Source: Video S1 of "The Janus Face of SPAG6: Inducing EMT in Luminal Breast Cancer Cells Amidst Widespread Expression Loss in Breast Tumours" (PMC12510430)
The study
The authors examine SPAG6, which encodes a conserved flagellar motility protein, in breast tumours, and overexpress it in cultured human luminal-type breast cancer cell lines to test what it does to growth, migration and cell-cell junctions.

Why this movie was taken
It is a wound healing assay in one of these lines, MCF-7. A cell-free gap was made in a confluent culture and the cell fronts were followed by time-lapse microscopy. Left side, labelled WT: control MCF-7 cells. Right side, labelled SPAG6: MCF-7 cells stably expressing SPAG6, introduced by lentivirus as a GFP fusion. The images are greyscale transmitted light with a phase-contrast appearance; no fluorescent marker is shown. The cells were kept at 37°C and 5% CO2, with one image every 5 min for 24 h. Clock printed at lower left, 00:00:00 to 24:00:00; scale bar 100 µm.

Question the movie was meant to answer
How do the cell fronts on the two sides of the gap behave over 24 h, and do control and SPAG6-expressing cells differ in their movement?

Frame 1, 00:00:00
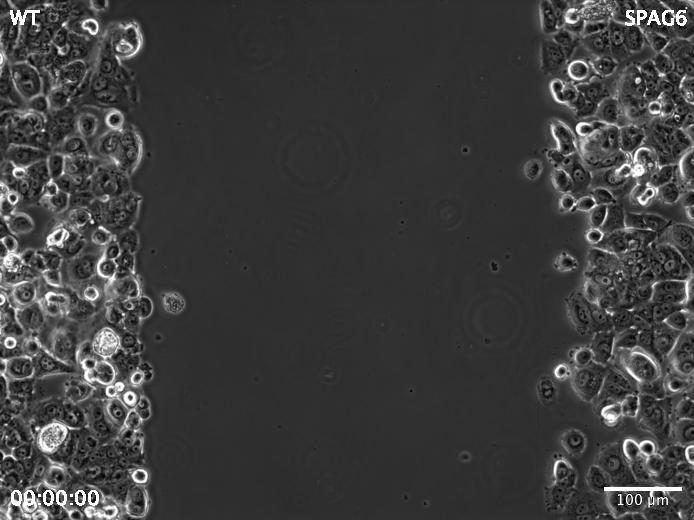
MCF-7 cells are luminal breast cancer cells that keep much of their epithelial character: E-cadherin junctions tie them into cobblestone sheets, so they usually move slowly and as a group. When a sheet gains a free edge, border cells lose contact on one side and typically respond through Rac-driven actin assembly, extending lamellipodia that grip the substrate and pull on the followers through their junctions. The experiment asks whether SPAG6, known from the axoneme of motile cilia and flagella and linked to microtubules, changes that advance or the cohesion behind it.

Neither sheet has visibly begun to invade the gap, which is about 500-550 µm wide. The control border is nearly straight, and the close-up shows compact, rounded edge cells without broad lamellipodia, backed by crowded neighbours with clear nuclei and nucleoli. Bright round cells among them are weakly spread, and may be dividing, dying or loosely attached; the coarsely granular ones are probably degenerating. The SPAG6 border is already more ragged, with several single cells lying just ahead of it, whereas the control has one obvious outlier. This could reflect weaker cohesion, but seeding or gap-making could equally produce it, so it serves as the baseline against which later movement must be judged.

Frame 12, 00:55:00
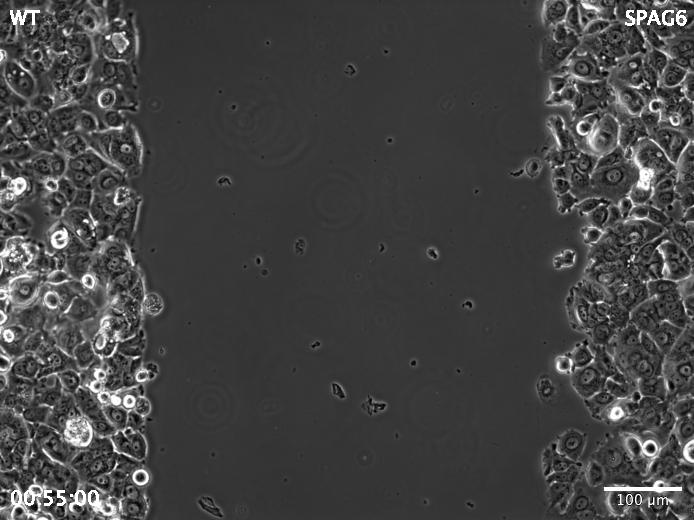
Over the first hour both sheets are re-establishing adhesion and organising their margins rather than closing the gap, since neither front has advanced measurably. In the control, several lobed border cells flatten against each other by about 20 min, and their free edges merge into a smooth, taut arc that then persists. Such a multicellular contour suggests tension shared through cell-cell junctions, possibly by a contractile actomyosin cable, although actin is not labelled here.

The granular control outlier jumps about 20 µm to the border between 30 and 35 min, then stays against it. That is far too fast for MCF-7 crawling, so it was probably a loosely attached cell carried by fluid or pulled by a retracting tether, not a migrating cell.

Many refractile SPAG6 border cells spread and flatten, while one isolated cell reshapes from compact to angular to lobed but barely travels. The SPAG6 margin remains uneven, without one continuous taut contour, but its baseline irregularity prevents attributing this to SPAG6.

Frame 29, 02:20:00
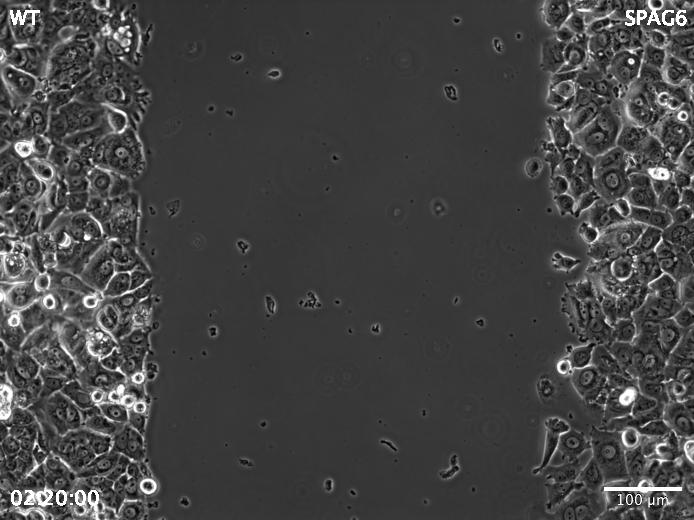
The control sheet begins to move outward while keeping its junctions. Beside the granular cell at the margin, its border cells flatten into polygons with distinct boundaries, and their smooth arc becomes an angular bulge by about 01:40 to 01:50. The front gains only about 10 µm there, so this is mostly spreading. The granular cell no longer projects: the margin reaches around it, whether by engulfing or underlapping it. Farther along, a free edge turns fringed by 02:20, probably its first ruffling; the straight segments may still be under tension.

The SPAG6 front has gained about as little, roughly 5 µm along the typical stretch of either border since the start, but its shapes are more individual. By 01:40 one border cell is stretching into a spindle with a tapered end along the margin, while the isolated cell changes shape almost in place. Protrusion is evidently active without yet producing much travel.

Within the control, a large granular round cell glides nearly 100 µm away from the gap, probably carried loosely over the sheet, and another becomes multilobed, suggesting apoptotic blebbing.

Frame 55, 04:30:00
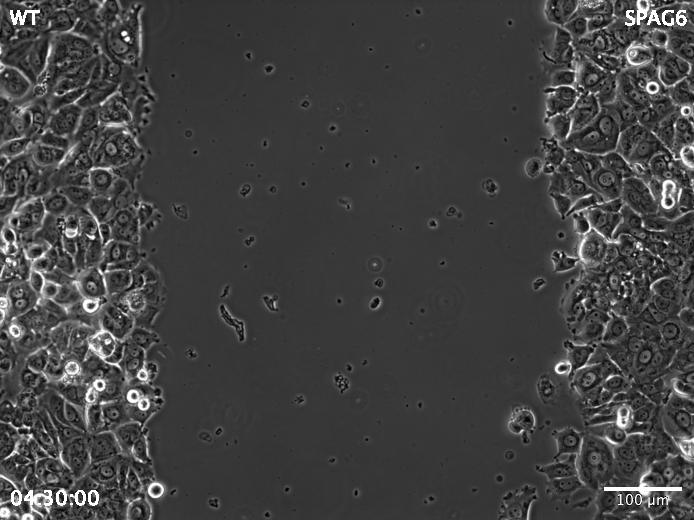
Two SPAG6 border cells break away, and one becomes the fastest crawler so far. A border cell with two nuclei spreads a broad, smooth, very thin fan into the gap from about 02:25 and carries its nuclei roughly 60 µm outward by 03:25. Its rear narrows to a long tail still fixed to the sheet, which is gone by about 04:05; by then the fan is ruffled and the cell has stalled. A fan-shaped lamellipodium with delayed rear release would explain this.

The spindle-shaped border cell escapes more slowly. It rounds up at its front while a long tail tethers it, and once the tail has largely retracted by 03:45 it moves about 25 µm outward, ending detached and ruffled. Two other outliers barely move, so detachment alone does not ensure migration. The SPAG6 sheet behind gains only a few micrometres, and whether SPAG6 loosened these cells is untested.

The control keeps its cells. Those at the bulge push out a thin lamella by about 03:25, gaining 10-15 µm without separating, and a straight free edge persists until about 03:45, then ruffles by 04:30. Local cable release and Rac-driven actin assembly could explain that switch. The granular cell now sits about 30 µm behind the edge.

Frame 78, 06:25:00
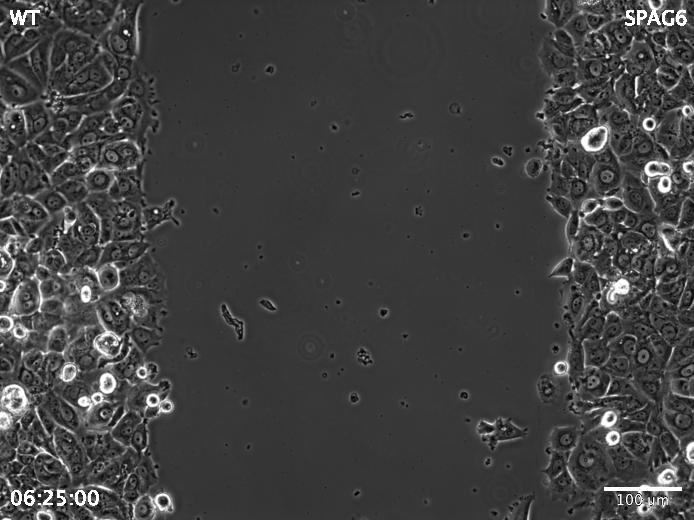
Border cells at both margins are testing their surroundings. In the control, one border cell fishes a particle out of the gap: a wedge of debris that had stayed put is touched by its narrow protrusion at about 05:05-05:15, tilts, and by 05:45 has been pulled some 15 µm toward the cell. The branched tip, about 40 µm ahead of the border at 06:25, is partly this cargo. Retrograde actin flow can drag beads bound to a lamellipodium in fibroblasts (PMC5299216), and probably does so here. The cell body stays attached to the sheet.

The detached SPAG6 spindle cell keeps crawling: its body moves about 25 µm, mostly in the first hour, and from about 05:30 it is elongated with a ruffled front and a lagging rear. A pointed border cell goes from spread to oval near 05:30 and back to triangular by 06:05 without net gain.

Within the SPAG6 sheet, a large flat cell collapses into a refractile ball between 05:25 and 05:30, leaving streaks like retraction fibres. Nuclei are still clearly outlined there one frame earlier, and the change is abrupt, so sudden loss of adhesion fits better than mitosis. Another cell becomes refractile and lobed, probably apoptotic.

The control margin has now gained about 15 µm, the SPAG6 margin 8-10 µm.

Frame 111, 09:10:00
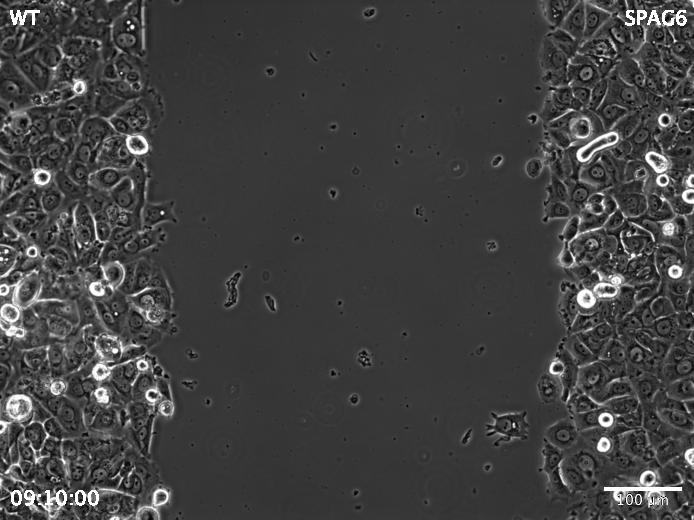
The control leader draws its captured particle over itself. The debris sits at the cell's tip until about 07:45, then is carried some 35 µm to the cell's base by 08:55, past the nucleus. Meanwhile the front loses its branches and becomes a wedge between straight, concave edges, so the cell is pulling against attached neighbours while its surface flows rearward. Whether the particle is on or inside the cell is not shown.

In the SPAG6 sheet, the large rounded cell elongates between 08:15 and 08:35 into a refractile rod about 60 µm long, which then rotates. It has no persistent cleavage furrow and no separate daughters, so a poorly attached cell deforming under cortical contraction fits better than anaphase. The lobed cell blebs and breaks into several refractile bodies, consistent with apoptosis.

The escaped SPAG6 spindle cell has stalled. Its front-rear shape gives way to short protrusions pointing in several directions, so it has probably lost a dominant leading edge. The pointed border cell rounds near 08:15, then lies back along the margin without net gain.

The granular control cell shifts about 20 µm outward, so engulfment and carriage over the sheet both remain possible. The control margin has gained about 18 µm since the start and the SPAG6 margin about 11 µm, a difference still within the unevenness along each border.

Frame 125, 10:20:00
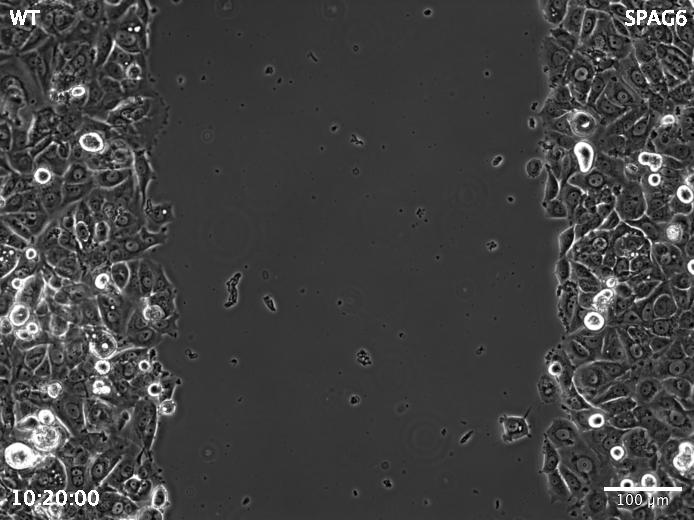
The refractile SPAG6 rod behaves like a contracting, weakly held cell rather than a dividing one. It lengthens from about 60 to nearly 90 µm by 09:25, draws in to 55 µm by 09:50, stretches again to about 90 µm at 10:05, and is a pear-shaped body of some 40 µm by 10:20, with no daughters. Anaphase elongation does not normally reverse twice. Repeated cortical contraction, or pulling and recoil on residual tethers, would explain it.

The detached SPAG6 spindle cell snaps back: by 09:35 long thin fibres mark where its gap-facing side had been, and its body has shifted about 10 µm toward the sheet, then becomes compact and square. Rounded SPAG6 border cells flatten along the margin into a smoother, more continuous edge, so this sheet can also build shared contours, but it barely advances.

The control front still gains ground by local protrusion. Two straight, taut edges turn pointed or fringed, with 10-15 µm gained near the rounded border cells, consistent with tension giving way to actin-driven extension. Several bright control cells shift about 60 µm, one backward around 10:00-10:10, too abruptly for crawling, so they are probably loose over the sheet.

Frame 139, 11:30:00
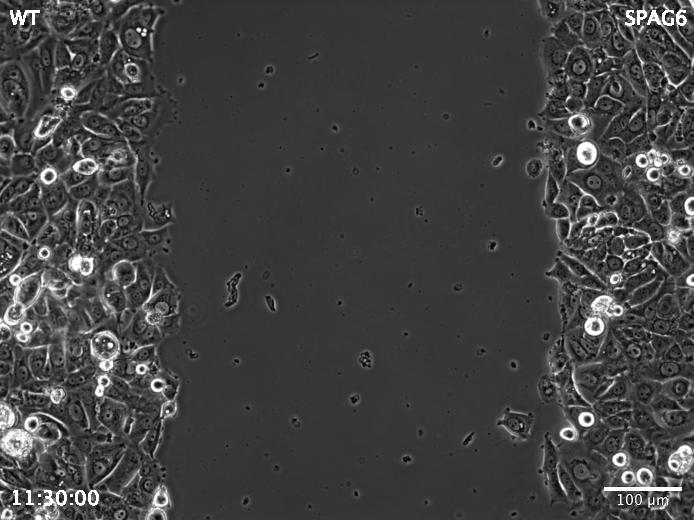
The control edges ahead slowly while the SPAG6 margin mostly reworks itself. Since the start the control border has gained about 25 µm and the SPAG6 border about 14 µm, though each varies widely along its length. This hour the upper control lamella and the border above it gain roughly 10 µm, while the former branched leader and the cohesive bulge hold nearly still. The leader now carries its captured particle beside the nucleus. Straight or concave edges persist between these attached points, so junctional tension probably still resists protrusion.

The SPAG6 margin loses some of its newly smoothed contour: by 11:30, elongated border cells form a wedge 10-15 µm into the gap while remaining attached. The detached cell stays angular and barely travels, consistent with competing protrusions or adhesions.

The pear-shaped SPAG6 cell briefly lengthens again, then rounds by about 10:55 and remains single, which fits stretch and recoil of a weakly attached cell, though failed cytokinesis is not excluded. Nearby, the lobed cell becomes a cluster of small refractile bodies, probably apoptotic fragmentation. A vacuolated control cell becomes rounder and larger, perhaps swelling as it degenerates.

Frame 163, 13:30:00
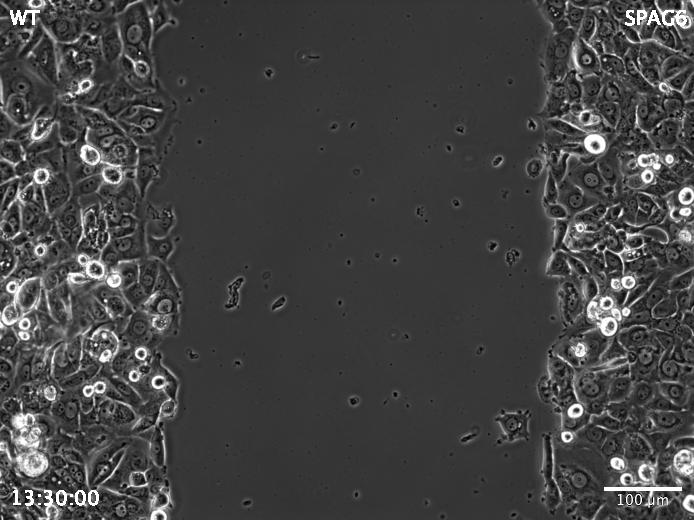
The control sheet keeps creeping forward while the SPAG6 border gains almost nothing: since the start they have advanced about 30 and 14-15 µm, and roughly 460-470 µm of the gap remains open. In the control, the uppermost border cells gain about 15 µm by spreading a thin sheet with a concave free edge. The former branched leader loses its ruffled outline, and smooth arcs now run between attached points there. Lower down, a border cell elongates along the margin. Junctional tension is probably still holding back protrusion.

The SPAG6 wedge persists and broadens rather than releasing its cells. Lower on that border two cells, joined end to end, narrow into a line about 100 µm long lying along the edge, so their axis runs parallel to the gap and cannot help close it. The detached cell stays spiky and stationary.

Cell loss probably continues behind both fronts: a granular control cell becomes multilobed, and refractile SPAG6 bodies become more numerous. The vacuolated control cell has lost much of its bright halo, weakening my swelling interpretation; it may be flattening or becoming leaky.

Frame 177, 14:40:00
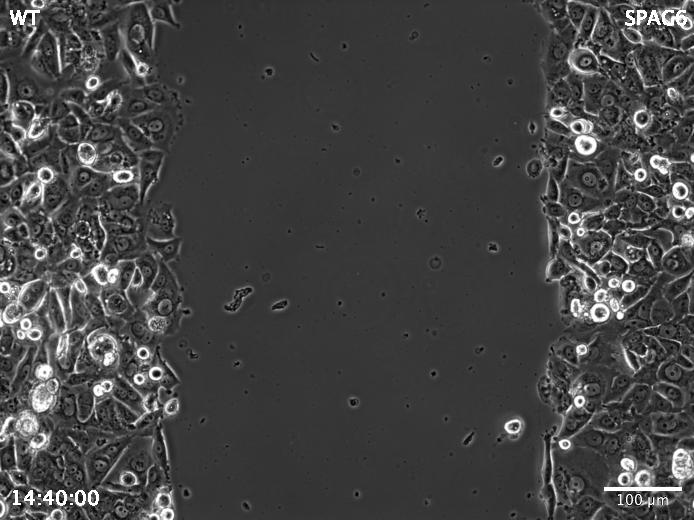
The isolated SPAG6 spindle cell, long held in place by competing protrusions, lets go. It is still flat at 13:55, a triangle with concave edges and a clear nucleus with nucleoli, and by 14:00 it is a refractile oval; it then stays compact, about 25 µm across, in almost the same place. A small skirt remains on the substrate. A collapse within one five-minute interval, from a cell with an intact nucleus, means its adhesions gave way and its cortex contracted. Mitosis is less likely, and early death would look similar.

In the control, a rounded border cell becomes brighter and oval by 14:30 and bulges just beyond the margin, probably losing its hold on substrate and neighbours rather than leading them. Above it the sheet stays cohesive: the upper border extends a thin, fringed lamella by roughly 10 µm, while a border cell below tapers beside a concave notch, consistent with pull between attached points.

The two end-to-end SPAG6 cells remain stretched along their margin, and the wedge gains nothing clear. The control has now gained about 33 µm since the start against roughly 14 µm for the SPAG6 border; about 465 µm remains open.

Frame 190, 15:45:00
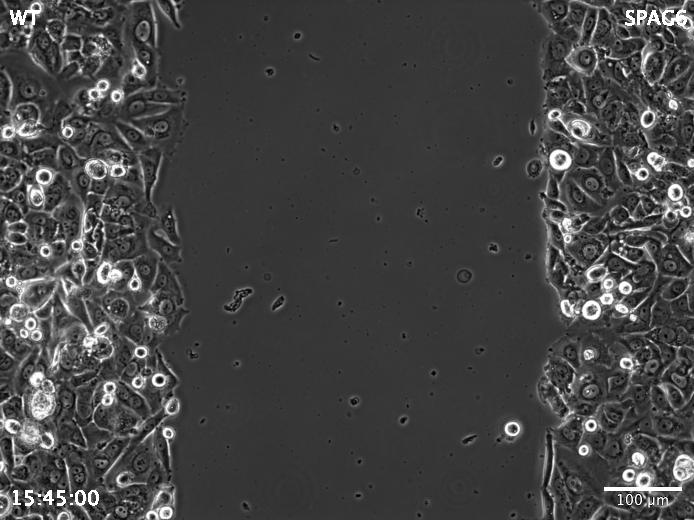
The clearest change is a control cell losing its contents, not migration. This large cell, holding bright bodies inside a ring-like outline, keeps its size to about 15:10; then the bodies move out at its side between about 15:25 and 15:40, and a smaller granular ring remains, shrunk from roughly 40 to 28 µm. A vacuolated or dying cell shedding fragments is likely. Release of an engulfed cell could look similar, since MCF-7 cells can perform entosis, mainly when deprived of matrix (PMC12524069), but no engulfment is shown.

The isolated SPAG6 cell becomes almost perfectly round yet stays single some 100 min after rounding, which favours persistent detachment or early death over mitosis.

At the control margin, a spread border cell narrows into a tapered spindle along the edge, so its reshaping adds little advance, while cells above extend pointed protrusions by about 5 µm. The upper of the two end-to-end SPAG6 border cells straightens in place. The SPAG6 cell that had earlier formed a refractile rod, now round, drifts about 30 µm toward the gap across a nearly stationary sheet, so it is probably only loosely attached. The control border stands about 36 µm beyond its start, the SPAG6 border about 15 µm.

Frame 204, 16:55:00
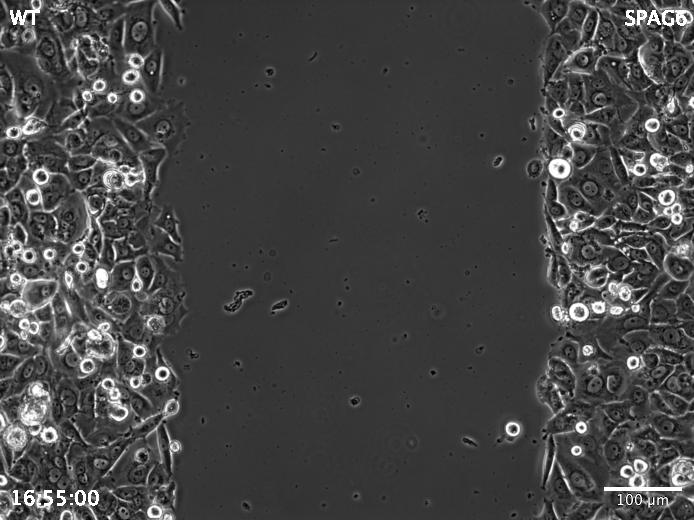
A contact between two SPAG6 border cells opens. The pair stretched end to end along the margin comes apart between about 15:55 and 16:05: the upper cell keeps its length of roughly 70 µm and tapers to a free tip, while the lower one draws back. Their shared junction, or the grip beside it, evidently failed under pull along the margin. One such event says nothing about SPAG6 itself, and it closes no gap.

In the control, an upper border cell flattens into a broad, fringed fan but gains only about 5 µm. Lower cells stay joined, with concave edges between pointed corners, consistent with anchored points resisting junctional tension. The granular cell behind the margin barely moves, and the ring-shaped cell that shed its bright bodies widens again to about 40 µm by 16:25, so it had not simply disintegrated.

Behind the control front, another bright ring-shaped cell condenses into a small oval by about 16:30, probably dying. A granular round cell shifts about 20 µm toward the gap, mostly by 16:10, so it is probably loose over the sheet. The isolated SPAG6 cell remains round and undivided nearly three hours after rounding, making normal mitosis increasingly unlikely. Roughly 455-460 µm of the gap remains open.

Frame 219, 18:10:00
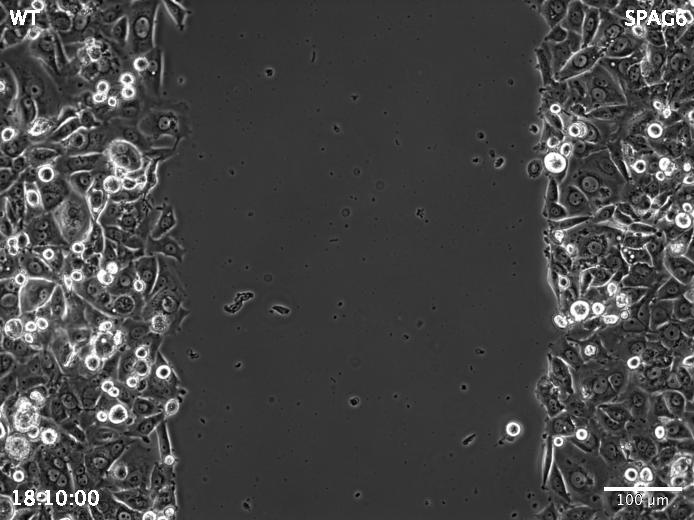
Behind the control front, a living cell rises and settles faster than the margin moves. About 60-80 µm behind the edge a broad oval gains a thick bright rim between 16:55 and 17:05, partly loses it from about 17:20 to 17:50, and is rounded again from 18:00. Two nuclei with nucleoli are visible inside, and were there in the flat cell beforehand. So this is probably a binucleate cell, or two tightly joined cells, drawing up and partly re-spreading. A fluid blister lifting the cell, like the domes of other epithelial cultures, is not excluded. A second large flat cell farther back also becomes more sharply outlined.

In the SPAG6 sheet, a comparable bright-rimmed cell loses its rim after 17:45 and is replaced by flat, outlined cells, so reversible rounding is not specific to controls. The upper SPAG6 border gains about 10 µm by spreading. Lower down, narrow border cells lie more perpendicular to the margin, perhaps redirecting pull toward the gap, but so far without clear advance.

The control fan becomes thinner with little gain, the isolated SPAG6 cell stays round, and roughly 460 µm remains open.

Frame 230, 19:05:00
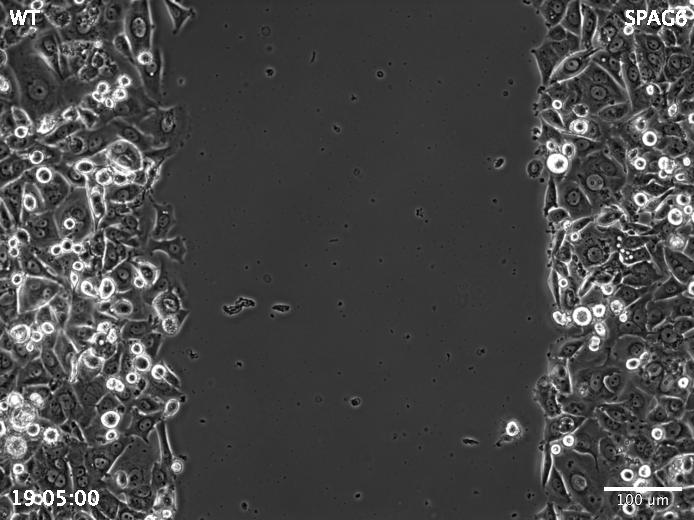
A body inside or on top of a flat control cell condenses while the margin barely moves. Well behind the front, a large polygonal cell keeps its outline, but granular material beside its nucleus sharpens into a bright slit by 18:30-18:45, then shrinks to a ring about 12-15 µm across by 19:05. The host cell and its nucleus stay flat and intact. A vacuole emptying, an engulfed cell being broken down, or a small loose cell rounding on top would each fit. The binucleate oval nearer the edge stays rounded.

At the control margin, the cell next to the granular one rounds into a sharp ring by 19:05, and the granular cell shifts about 10 µm outward with it, probably because local adhesions gave way. The uppermost border cell spreads about 10-15 µm into the gap, while another sharpens into horned corners between concave edges.

The upper SPAG6 border gains only 5-10 µm. The isolated SPAG6 cell, round for about five hours, turns pear-shaped with a dim skirt by 19:05. This could be early respreading or blebbing; no daughters appear. Roughly 450-460 µm remains open.

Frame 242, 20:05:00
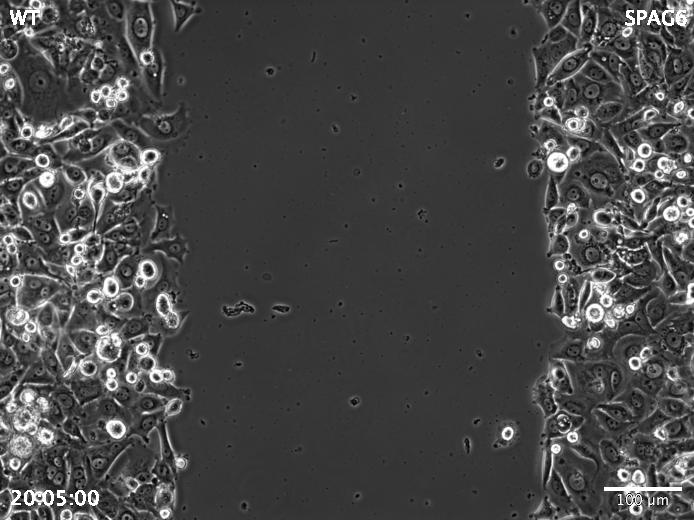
Loss of adhesion, rather than migration, dominates this hour. At the control margin, the cell beside the granular one has pulled in to a compact, bright ring by 19:25. By 19:55 it stretches into a curved body about 45-50 µm long, then recoils to about 30 µm by 20:05, still touching its partner. A weakly anchored cell deforming under residual tethers or cortical contraction probably explains this; it is not crawling into the gap. Higher up, a spread border cell draws into pointed corners with a concave edge, so its lamella yields no net advance.

Below, a tailed control cell gives way to two small round bodies by about 19:25. Division or apoptotic fragmentation is possible, as is separation of overlapping cells. Behind the front, a granular cell about 30 µm across keeps a sharp bright rim from about 19:35, so partial rounding spreads to cells with neighbours on all sides.

The SPAG6 margin breaks up locally, its long spindle contour replaced by shorter and rounded cells. The isolated SPAG6 cell's bright core becomes smaller and oval with a faint skirt, leaving respreading and degeneration both possible. Neither sheet clearly gains ground.

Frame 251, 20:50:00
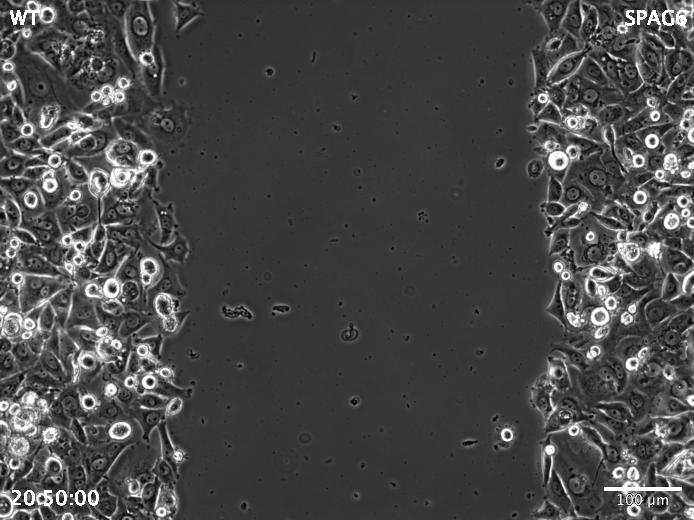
The clearest change is probably a cell dying inside the SPAG6 sheet. About 100 µm behind the margin, a beaded, curved structure contracts between 20:10 and 20:30 into a granular clump beside a refractile, angular body, then persists. Cortical contraction of a degenerating cell would explain this, though nearby debris being swept together could look similar. Just above it, a bright-rimmed oval blurs by 20:20, and flat, elongated cells occupy its place by 20:30, consistent with a rounded cell respreading.

Rounding also partly reverses in the control: the granular cell whose rim sharpened last hour loses its bright outline around 20:30, while its body stays in place. The upper control border cell exchanges pointed corners for a broad, rounded lamella, but its edge barely advances, so its protrusion is cycling. A SPAG6 border cell widens into a triangle, gaining only a few micrometres.

A loose body travels roughly 200 µm across the gap from 20:30 to 20:50, supporting fluid transport for earlier abrupt shifts. The isolated SPAG6 cell keeps its small core and granular skirt; roughly 450-460 µm remains open.

